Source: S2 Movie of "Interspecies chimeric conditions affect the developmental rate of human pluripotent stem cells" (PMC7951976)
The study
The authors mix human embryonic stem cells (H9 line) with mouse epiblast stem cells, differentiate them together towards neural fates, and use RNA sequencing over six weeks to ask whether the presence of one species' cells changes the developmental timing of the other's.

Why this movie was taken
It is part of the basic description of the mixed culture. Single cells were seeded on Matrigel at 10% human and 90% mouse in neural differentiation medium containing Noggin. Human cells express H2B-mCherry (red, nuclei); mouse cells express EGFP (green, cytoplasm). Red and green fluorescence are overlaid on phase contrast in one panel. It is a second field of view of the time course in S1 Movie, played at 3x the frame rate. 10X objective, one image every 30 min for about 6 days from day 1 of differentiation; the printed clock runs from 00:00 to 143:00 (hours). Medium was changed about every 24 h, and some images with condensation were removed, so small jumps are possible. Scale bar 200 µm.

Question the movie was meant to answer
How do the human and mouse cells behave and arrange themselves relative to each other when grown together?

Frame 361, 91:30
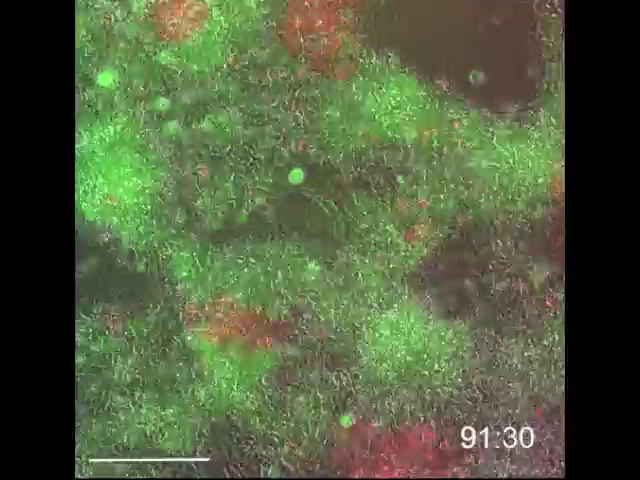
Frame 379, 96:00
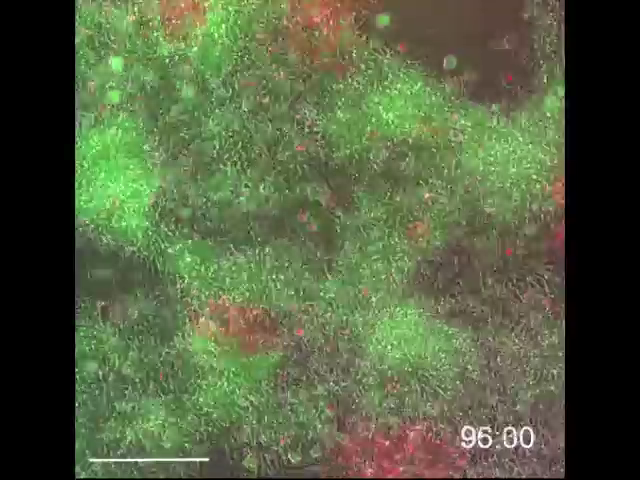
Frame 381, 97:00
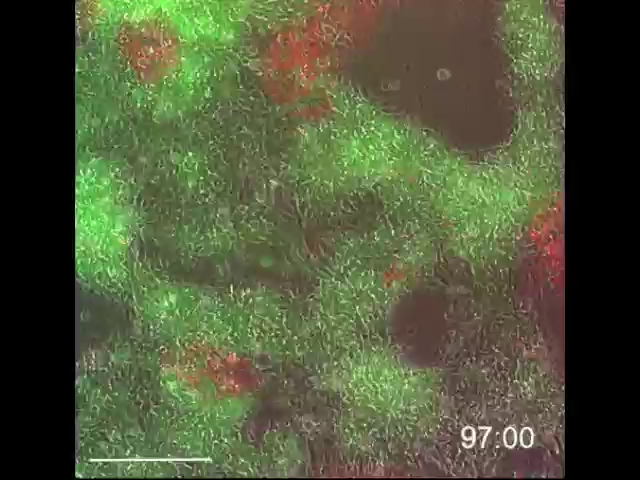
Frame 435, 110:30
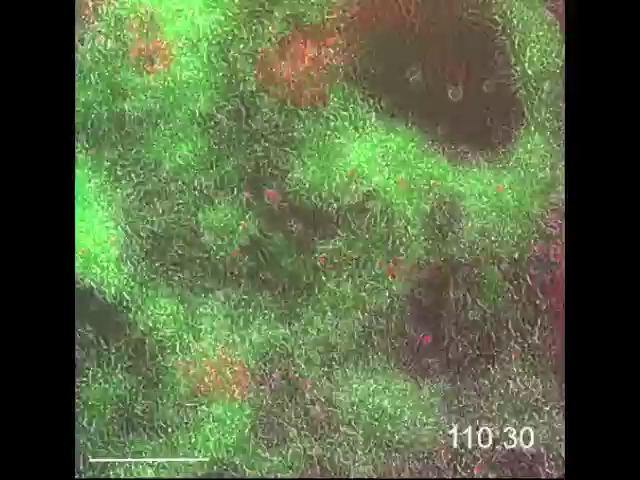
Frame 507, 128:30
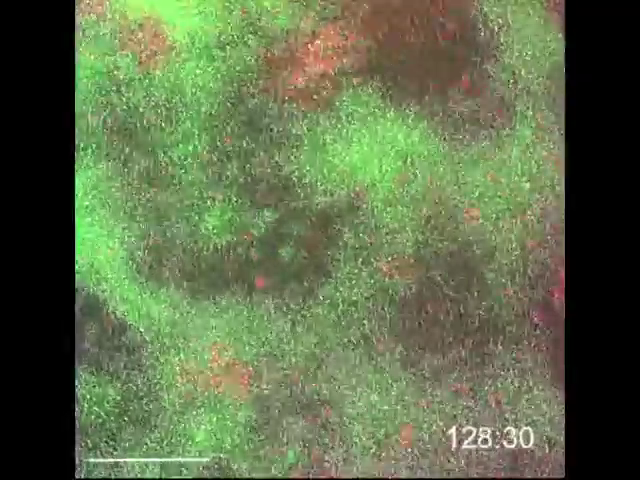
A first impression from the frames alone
The same site opens three times, each time at or soon after a probable medium change. Seen: a smooth opening appears here at about 77:00, is largely covered by about 93 h, reopens at 97:00, is covered again by about 110 h, and reopens larger at 142:30. Each opening has the same place relative to the small human cluster. Inference: the site is a persistent weak point, through altered matrix, weak cell-matrix adhesion or a convergence of tissue tension. Cells repeatedly cover it without becoming firmly anchored. The neighbouring human cluster stays attached, which points to a local property rather than uniform rinsing damage. The notes describe each event but not the recurrence.

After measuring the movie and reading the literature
Same thin patch looks bare after plate handling
One thin patch in a mixed human-mouse cell layer looks bare after three of four plate-handling events, but its disappearances in between are at least partly loss of visibility, because a neighbouring gap that was already bare fades from view and clears in step with it.

Two limits come first. No undisturbed culture, focus series or adhesion signal exists, so cause cannot be tested. And when chance is judged only within similarly non-green tissue, the exact position of the openings is not beyond chance (P=0.15-0.27; low-powered).

What is seen: one thin patch beside a small human cluster looks bare after three of four handling events in this movie. Registered holes at 80:30, 97:00 and 142:30 overlap by 0.63 and 0.81 of the smaller. The events are jumps of the field with one-hour clock skips, matched in the second movie, as if the plate had been removed for feeding. At 52:30 the patch did not open.

Timing differs from the first reading. Opening 1 is slow: thin tissue parts and the hole widens for about five hours at a fixed stage position, probably real retraction in a layer gathering into ridges. After 97 h the patch stays largely bare until about 114 h, not covered by 110 h.

The coverings are confounded. A larger gap, bare since about 53 h, also gains texture before the 97 h event, becomes nearly as textured as tissue at 119-139 h, and clears with the site. The two textures correlate at 0.84, 0.54 and 0.85 between jumps. Immediately before the last reappearance the site is blurred and speckled. So apparent covering does not prove that cells spread there. Some elongated texture at 118-135 h could still be cells, and green-minus-red residuals at the site are slightly negative at all three openings, so loss of some mouse cells is not excluded.

The site is not special in kind. Low-texture area rises at seven of eight event instances in two fields, S2 at 52:30 being the exception and the S2 75 h rise modest. This favours thin tissue revealed, and sometimes enlarged, around handling over a single weak anchor. The human cluster staying attached shows only that dense tissue survives better.

The paper does not discuss gaps in the passages read; its Fig 2 shows similar bare areas on days 4 and 8; Fig 1 is a schematic. Hole formation with healing or persistence is studied in epithelial layers. What remains new is a recurrence in one patch of one well.

Judgement: recurrence within one thin patch is real; repeated closure is unproven; weak adhesion or tension is untested. Focus stacks just before and after each medium change would settle it.

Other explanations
1. Real repeated opening and re-covering at a weak-adhesion point (about 20%). For: same patch; slow widening after 75:30; elongated texture near 120-130 h. Against: known-bare gap shows the same apparent covering; exact position is no better than chance within non-green tissue; nothing measures adhesion, matrix or tension.
2. Pure focus or re-seating artefact with no real change (about 7%). For: stage position and sharpness change at the jumps; site and gap textures co-vary and run opposite to dense tissue. Against: hole 1 grows over 5 h within one fixed-position segment while dense texture stays 1.3-1.65.
3. Spontaneous contraction or hole nucleation unrelated to handling (about 3% as the whole story; plausible contributor to opening 1). For: gradual widening; tissue piling into ridges; ROCK inhibitor on day 0 only. Against: no new opening here in 44.5 h without a jump, though visibility then is poor.
4. Special effect of the neighbouring human cluster: other gaps in S2 and gaps in mouse tissue of S1 behave similarly. Not tested statistically.

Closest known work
Nearest opened: PMC13469578 (in part), a model of spontaneous hole formation in epithelial monolayers, citing MDCK experiments on soft gels; holes heal or persist depending on friction and activity. Same: holes in a cell layer that close or persist. Differs: simulation and MDCK, no handling; passages read do not mention reopening at one site.
PMC11720352 (opened in part): human iPSC-derived neurons on Matrigel or laminin alone form larger cell-body clumps. Same: neural cells on Matrigel drawing into clumps. Differs: no gap recurrence.
PMC8514103 (abstract only): HRAS epithelium loses monolayer integrity and compacts. PMC8784910 (abstract only): coatings for long-term neural adhesion; context only.
Left as new: only that one thin patch looked bare after three of four handlings, in one well. Six searches found no such recurrence; a limited search.

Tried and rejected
Claim narrowed after check: 'same exact point' became 'same thin patch', because the non-green null gave P=0.15-0.27. 'Every handling' became 3 of 4. Frame-to-frame texture correlation did not separate attached from floating material: dense tissue 0.23-0.66, like the site. G-R change was inconclusive, with global illumination also changing. Green-edge position moved 3-13 px with no consistent direction. The texture threshold also flags thin or defocused tissue, so areas are approximate; thresholds 0.3 and 0.5 gave the same signs. Post-event low-texture masks overlap across S2 (0.52-0.67, null 0.09-0.15) and less in S1 (0.42, 0.36, 0.19; last P=0.03), without restriction to thin tissue. Whole-field registration differed from local by up to about 9 px, so local matching was used. A check only loaded arrays.
Cannot be run here: focus stacks, adhesion or matrix stains, an undisturbed culture.

